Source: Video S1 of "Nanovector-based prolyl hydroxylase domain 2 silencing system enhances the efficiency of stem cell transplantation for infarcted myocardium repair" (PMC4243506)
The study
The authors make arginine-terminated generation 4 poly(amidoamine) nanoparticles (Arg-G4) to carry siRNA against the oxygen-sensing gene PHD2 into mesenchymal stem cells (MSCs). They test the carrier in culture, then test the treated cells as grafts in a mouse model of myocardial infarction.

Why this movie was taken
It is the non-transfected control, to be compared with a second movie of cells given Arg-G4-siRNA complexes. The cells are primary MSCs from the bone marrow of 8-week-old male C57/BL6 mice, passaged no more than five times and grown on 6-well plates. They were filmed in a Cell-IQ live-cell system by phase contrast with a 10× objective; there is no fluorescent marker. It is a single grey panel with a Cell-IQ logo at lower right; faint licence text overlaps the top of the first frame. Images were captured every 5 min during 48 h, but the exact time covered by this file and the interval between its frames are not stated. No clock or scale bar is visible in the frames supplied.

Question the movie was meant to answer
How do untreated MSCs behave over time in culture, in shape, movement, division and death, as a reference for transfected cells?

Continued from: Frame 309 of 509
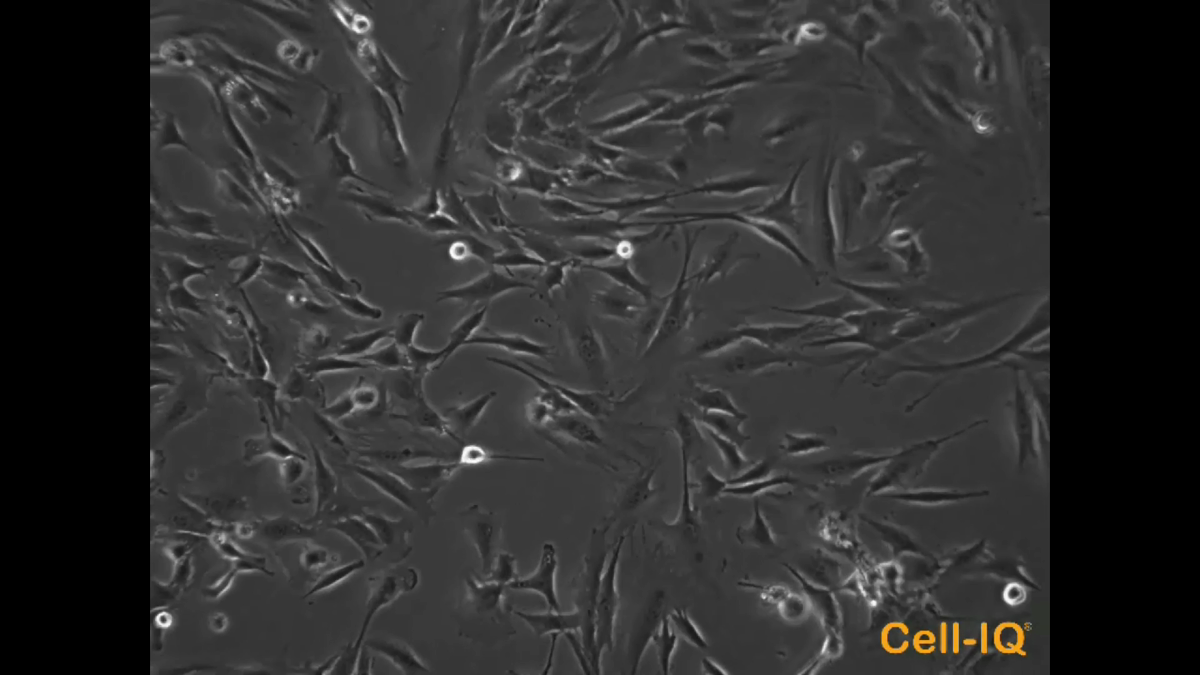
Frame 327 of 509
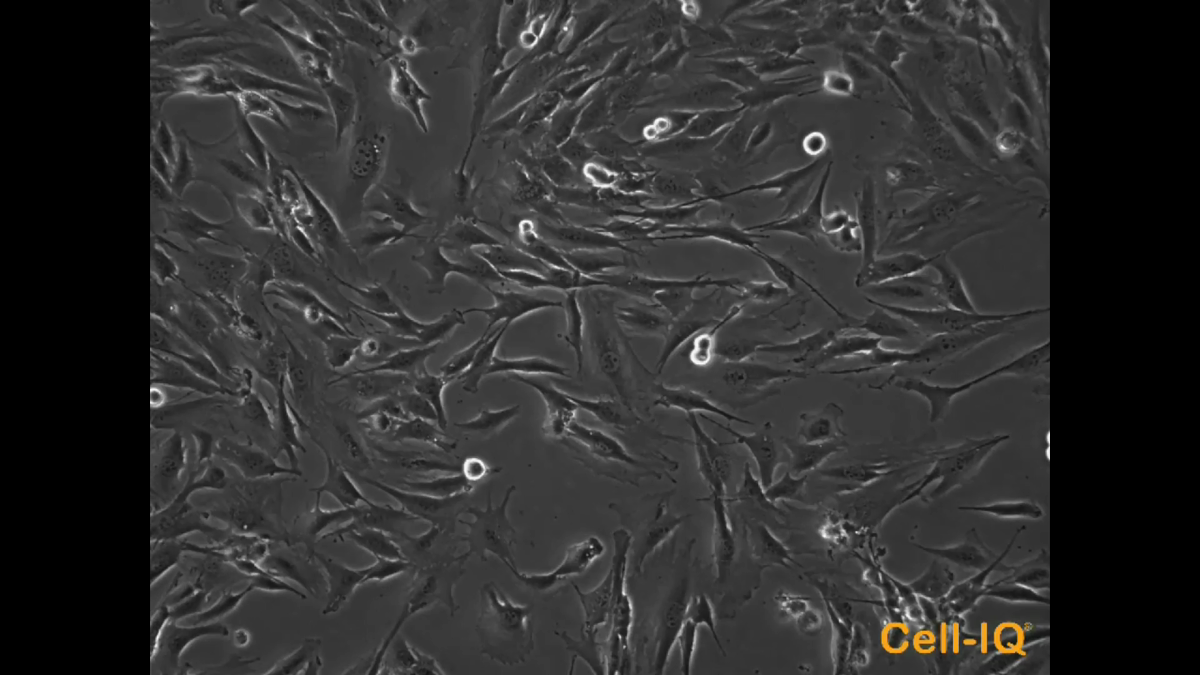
Division picks up again in these MSCs, so the easing I suggested was only a lull. Few cells round up at first, then several in and around the upper group enter mitosis nearly together. The spindle beside the three-armed cell first thickens and shortens, then rounds, splits and begins to respread. Below it, a long spindle pulls into a bright body still tethered by a thin process and is soon a doublet, so collapse and cleavage take far less time than its spread phase. That tether is probably a retraction fibre, which in other cells keeps a link to old adhesions.

In the upper group, one sphere divides and flattens as a broad neighbour draws in its margins, leaving fibres around it. Crowding there has not visibly stopped cycling.

The sphere with the long process has lost that process yet remains whole while others complete division, making mitotic delay or failed adhesion more likely. The swollen lower-right cell still has not recovered.

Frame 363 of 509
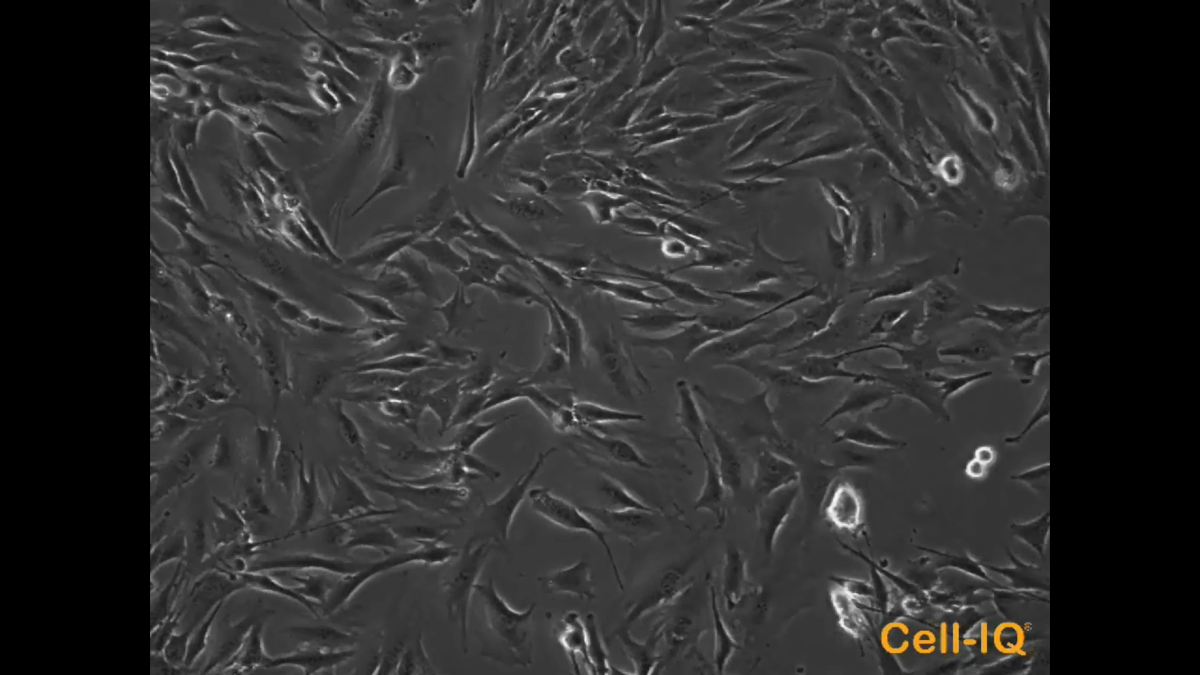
These MSCs keep dividing, but rounded cells become scarcer as the earlier wave respreads, while more slim spindles pack in parallel in the upper group. Daughter cells probably align there through crowding and contact guidance. The three-armed cell loses its arms, becomes a sphere, cleaves and already lies as slim, spread cells. Below it, two neighbours round together and quickly regain low, angular shapes, so a complex spread shape again costs little time at mitosis.

In the right-hand open area, a broad cell joined to the granular cluster has withdrawn abruptly, leaving bare plate and one large, ragged bright body; nearby, a fresh doublet suggests another division. The broad cell may be entering mitosis with engulfed debris, or contracting and failing.

The long-delayed sphere, now without its process, widened by about a quarter, roughly doubling its volume if spherical, then dimmed and by frame 354 collapsed into a granular body among its neighbours. Swelling before collapse supports death with lost membrane control, rather than flattening after mitotic slippage. The pale swollen body at the lower right also shrank to granular remnants, supporting death.

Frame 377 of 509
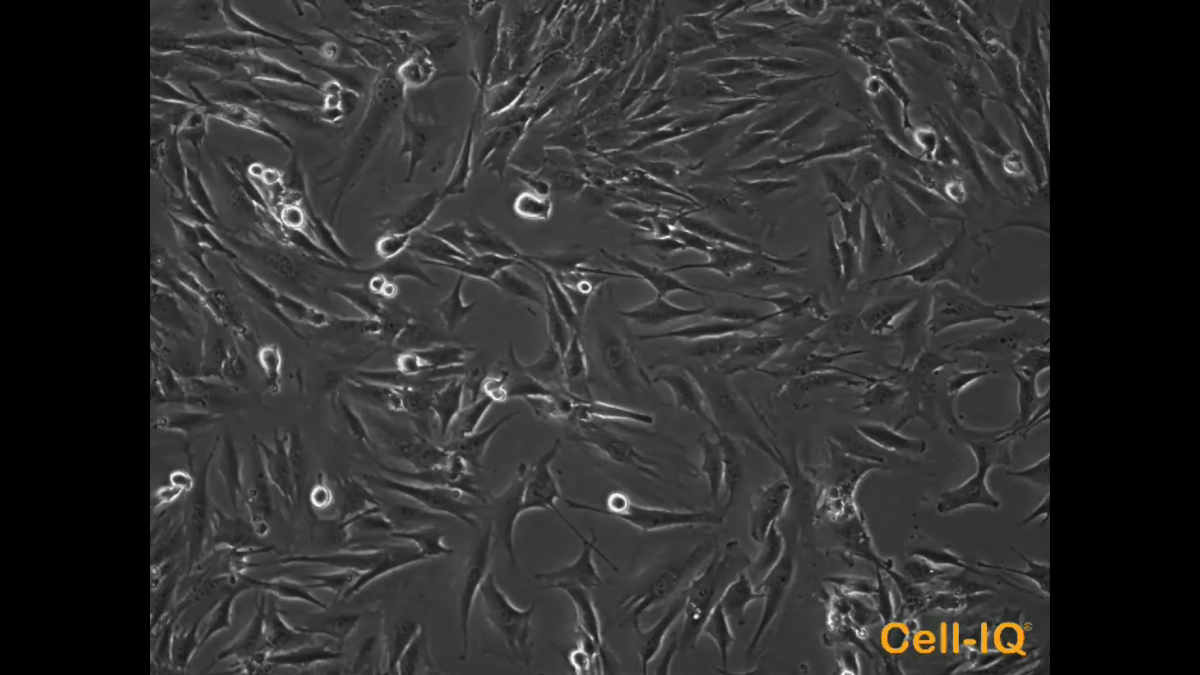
These MSCs enter another wave of mitosis, so the scarcity of rounded cells was again a lull. Spheres appear through the left and central culture, and several complete cleavage: one by the central open area becomes a doublet, then leaves one sister round as the other apparently flattens. A flat cell in the upper gap, its nucleoli visible before, has contracted into a thick bright body, and a nearby teardrop still trails a process, consistent with prophase loss of adhesions before full rounding.

The ragged body in the right-hand area settles one question: it pinched in two, its halves elongated, and low cells with granular material now lie there. It was therefore probably dividing rather than failing, which supports the idea that attached or engulfed debris need not block cytokinesis. The doublet nearby respread into low, apparently still linked daughters.

The packed parallel spindles show few new spheres. Contact inhibition is possible, but so is chance, since they divided earlier.

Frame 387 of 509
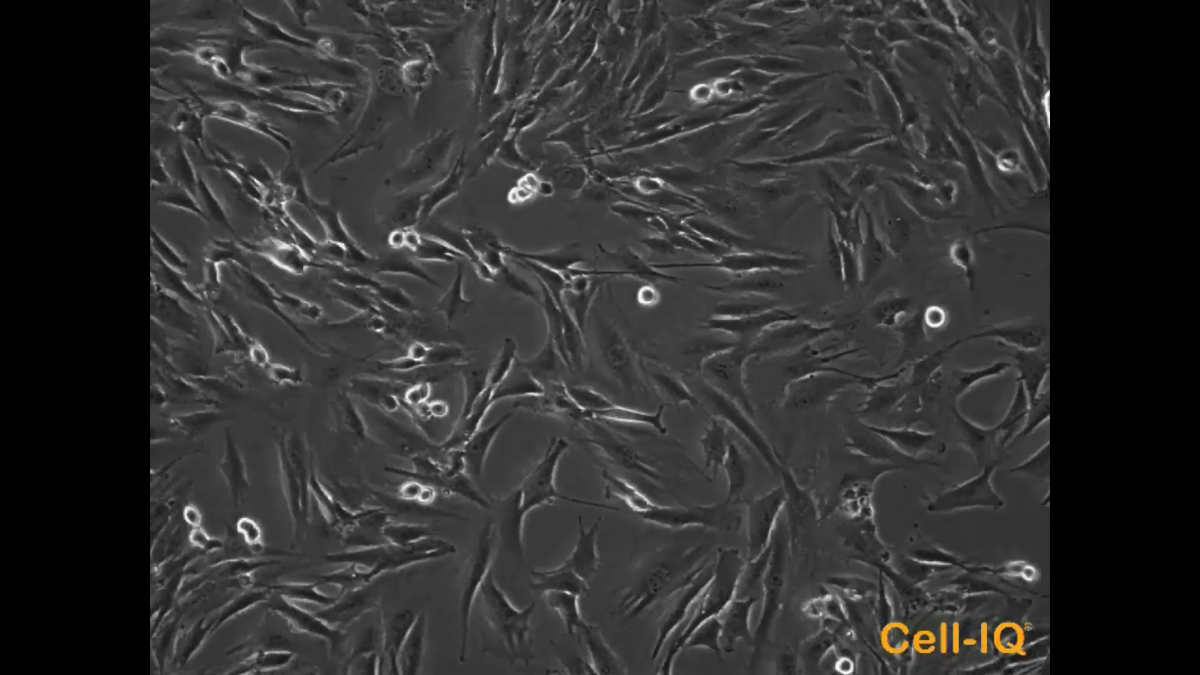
These MSCs carry the new wave through cytokinesis, and the two cells I read as entering mitosis did so. The teardrop let go of its process, became a smooth sphere and cleaved into a pair. The flat cell from the upper gap also rounded fully, but stayed whole until after the teardrop had split and is now a cluster of several bright lobes. That may be two daughters with blebs, since cortical blebbing is common at cytokinesis, but a multipolar division or early death could look similar.

Other pairs, in the left-hand group and at the central open area, have already flattened, while fresh spheres replace spread cells on the right.

A spindle among the packed parallel cells also rounded and is now a doublet, so contact inhibition there is at most partial and chance better explains the earlier quiet. The granular round cell at the upper left neither divides nor respreads, suggesting delay or death.

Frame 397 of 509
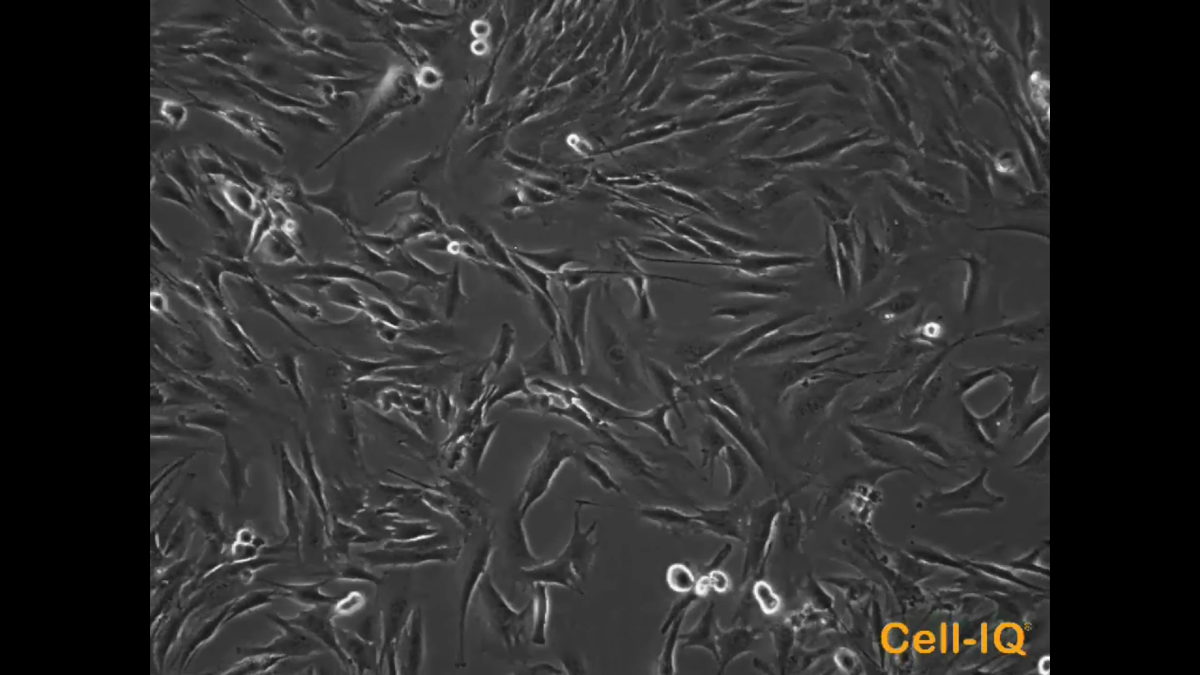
The wave of division in these MSCs keeps rolling, with exit from mitosis nearly matching new entry. The lobed cell in the upper gap lost its roundness piecemeal and is now low and angular, so blebbing daughters explain it better than early death; a multipolar division is not excluded. Both isolated spheres on open plate cleaved. The one nearer the centre gave low cells, while the other leaves one body round as its sister apparently flattened, again showing that sisters regain adhesion separately.

At the edge of the crowded upper group, a long spindle shortened through a teardrop into a sharp doublet, and a sphere nearby also elongated, so packing still permits division. Among the lower spindles, neighbours rounded one after another into spheres and doublets on newly bared plate, probably as their adhesions and neighbour contacts gave way.

At the upper left, the granular round cell turned ragged, and a bright sphere now sits beside a flat cell contracting into a thick wedge. That flat cell may be entering mitosis, but overlap hides which cell made the sphere, so death there is unproven.

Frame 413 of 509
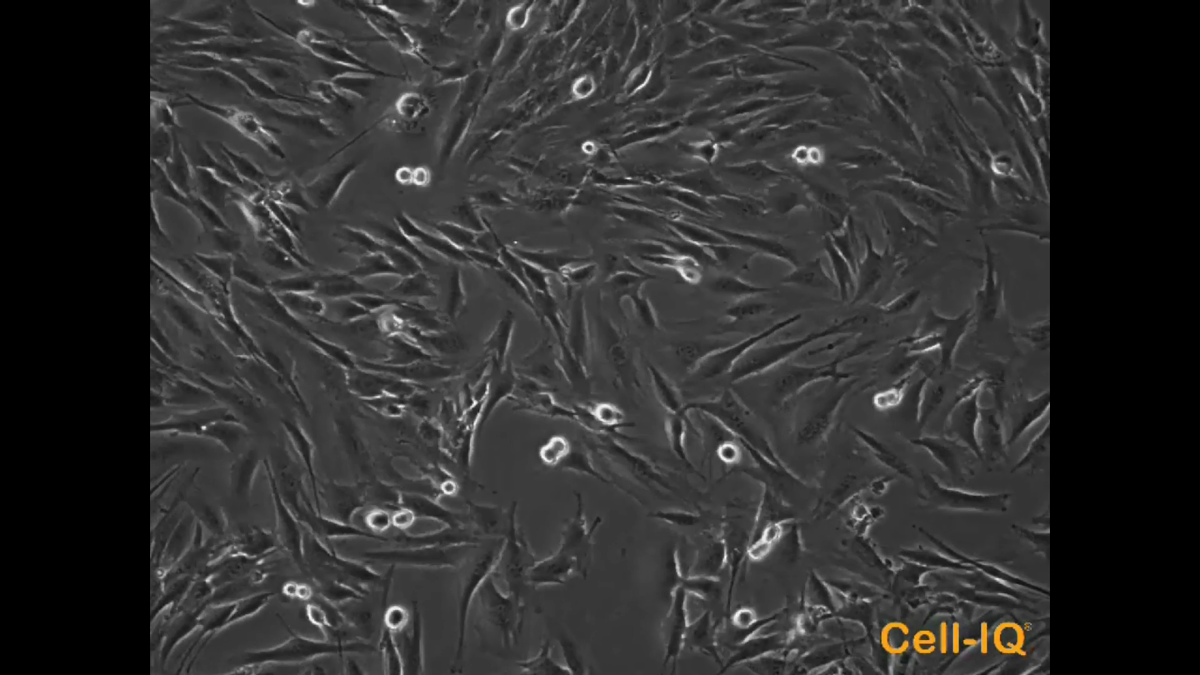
These MSCs carry the wave into new places while the earlier one resolves. At the edge of the central open plate, an arched, spread cell shortened, became a smooth sphere and then cleaved. Its long concave margin suggested that contractile tension was held by few adhesions; their release probably let the cell collapse quickly. A sphere in the upper gap followed the same course, while the spheres and doublets on bared plate below became low, angular cells.

The crowded upper group is now active too: a spindle on its right thickened into a doublet, and new rounded bodies stand among the parallel cells. This further weakens contact inhibition as an explanation for its earlier quiet.

The upper-left wedge did not enter mitosis. It drew in along a thin trailing process and is flat again, part of its nucleus with dark nucleoli showing beside a separate, large granular round body. That body neither cleaves nor spreads, so it is more likely a dead or dying cell lying against the flat one. Near the crowded group's edge, a small sphere, probably one sister of the earlier doublet, still has not respread, through delayed adhesion or death.

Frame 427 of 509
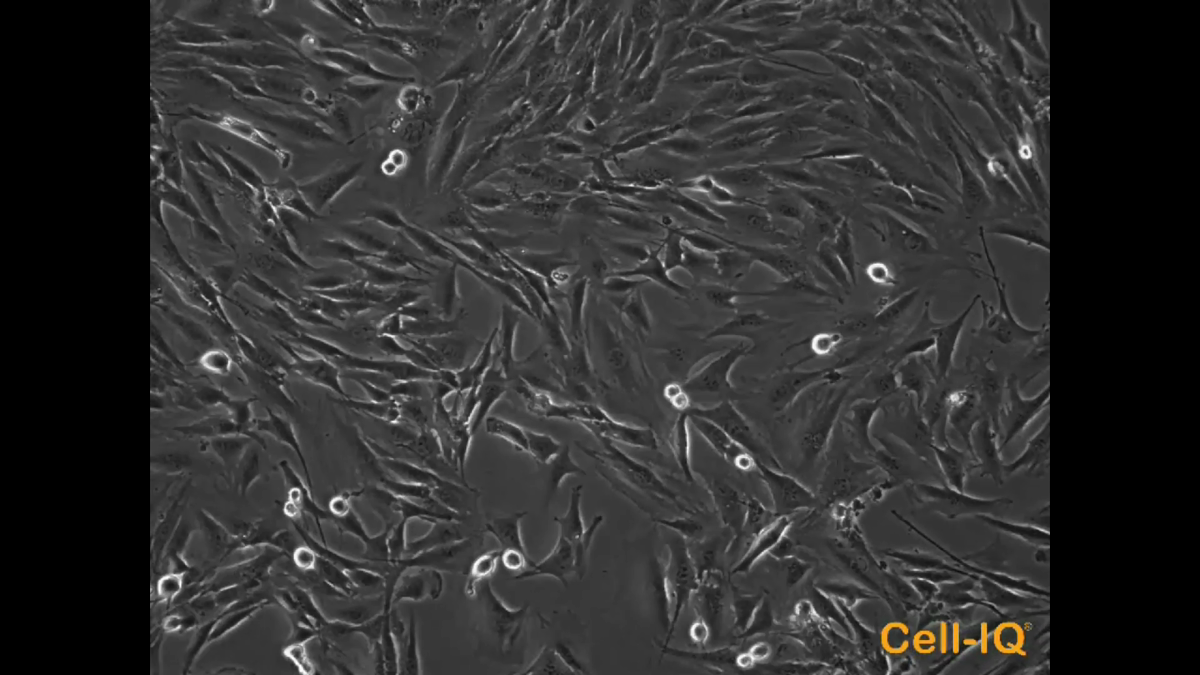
The wave of division passes through the left and lower culture, where neighbouring MSCs complete mitosis almost together. Two spheres among the lower spindles each cleave, briefly giving four small round bodies that are soon low cells; such synchrony suggests shared ancestry, though that is a guess. Above them, three cells round, divide and flatten within this same interval. The arched cell's daughters at the central open plate also respread, one clearly before the other, so each probably rebuilds its integrin adhesions independently.

Entry continues: a sphere left of the lower open plate has become a doublet, and two bright bodies now stand at its edge, one still tapering into a process. The crowded upper group holds few round cells again, having just divided.

Some cells lag. The upper-gap doublet rotates without respreading while later dividers finish, suggesting weak adhesion or failing daughters. Above it, the large flat cell stays spread, its many nucleoli plain again, with the granular body still resting against it; that body neither cleaves nor spreads, consistent with a dead cell. A sphere below the right edge of the central cluster has shrunk without visible cleavage, so early death is possible.

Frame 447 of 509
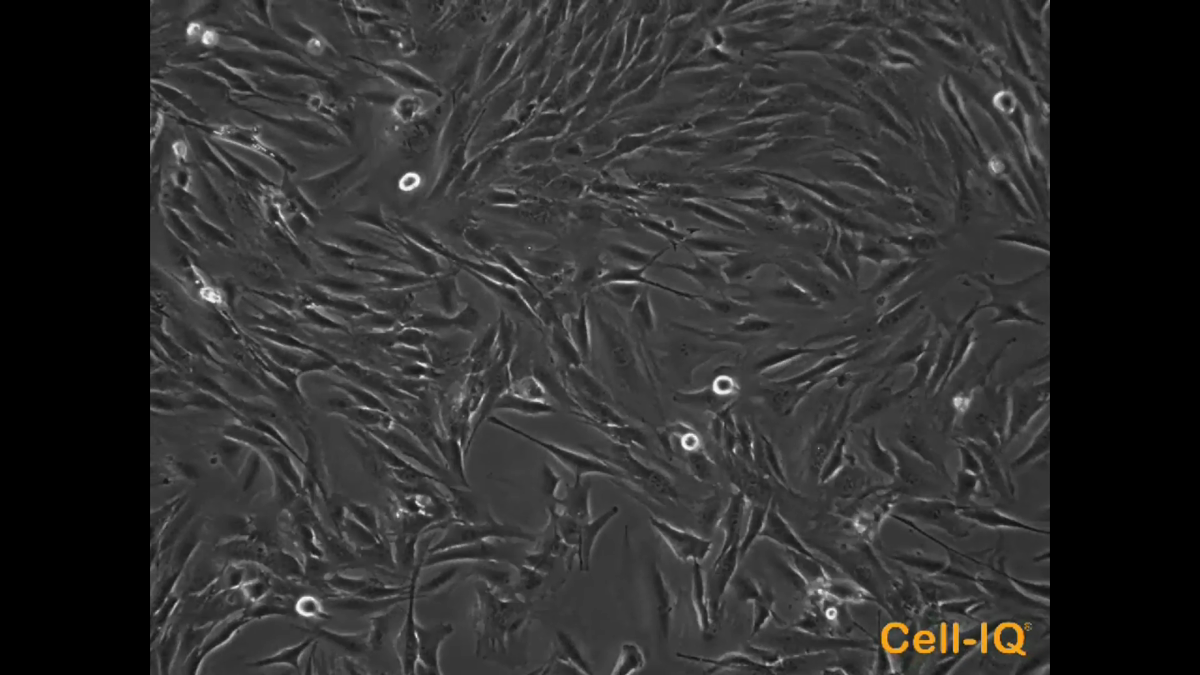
These MSCs carry the wave to completion, and exit from mitosis now clearly outpaces entry: few bright spheres remain, while slim, low cells fill much of the lower culture. Right of the central cluster, a spindle goes from spread to rounded, cleaved and spread again, and a neighbour follows slightly later. In the right-hand open area, another sphere stretches into a dumbbell whose daughters are soon parallel spindles, probably because rapid integrin re-engagement lets them align with the cells around them.

The sphere I thought had shrunk without cleaving apparently flattened into low cells, so early death there now looks wrong. The upper-gap doublet instead became one smooth, bright round body. Its furrow may have regressed, which in other cells leaves a binucleate cell, but one daughter lying over the other could look the same.

New spheres beside the central cluster and a pair at the upper left show that entry continues. The large granular body still neither cleaves nor spreads, favouring failure.

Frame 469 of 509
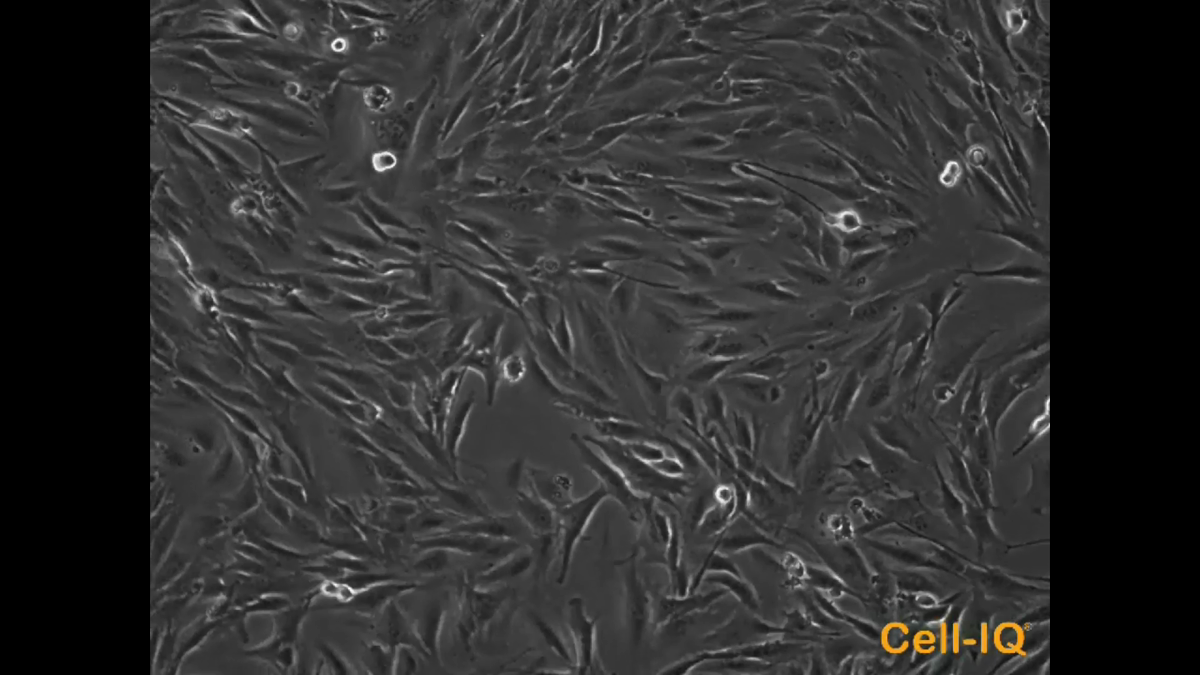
These MSCs re-enter mitosis on several fronts, so the completion I described was another lull. The spheres beside the central cluster and at the lower left cleave and flatten, followed by newly rounded neighbours. At the left edge, a bright lobed body resolves into two adjoining spheres, then a chain of about four, soon mostly slim cells; probably two neighbours divided almost together and rebuilt adhesions along the local alignment. The crowded upper group also produces spheres that quickly respread, so near-confluence has still not stopped cycling. On the right, one cell rounds while tethered by long processes and another is already a doublet.

The upper-gap body alternates between doublet and apparent single sphere without respreading. Two tumbling bodies, one sometimes over the other, explain this better than the furrow regression I suggested; failed adhesion of the daughters is likely. Nearby, the large granular body remains unspread and undivided, still favouring failure.

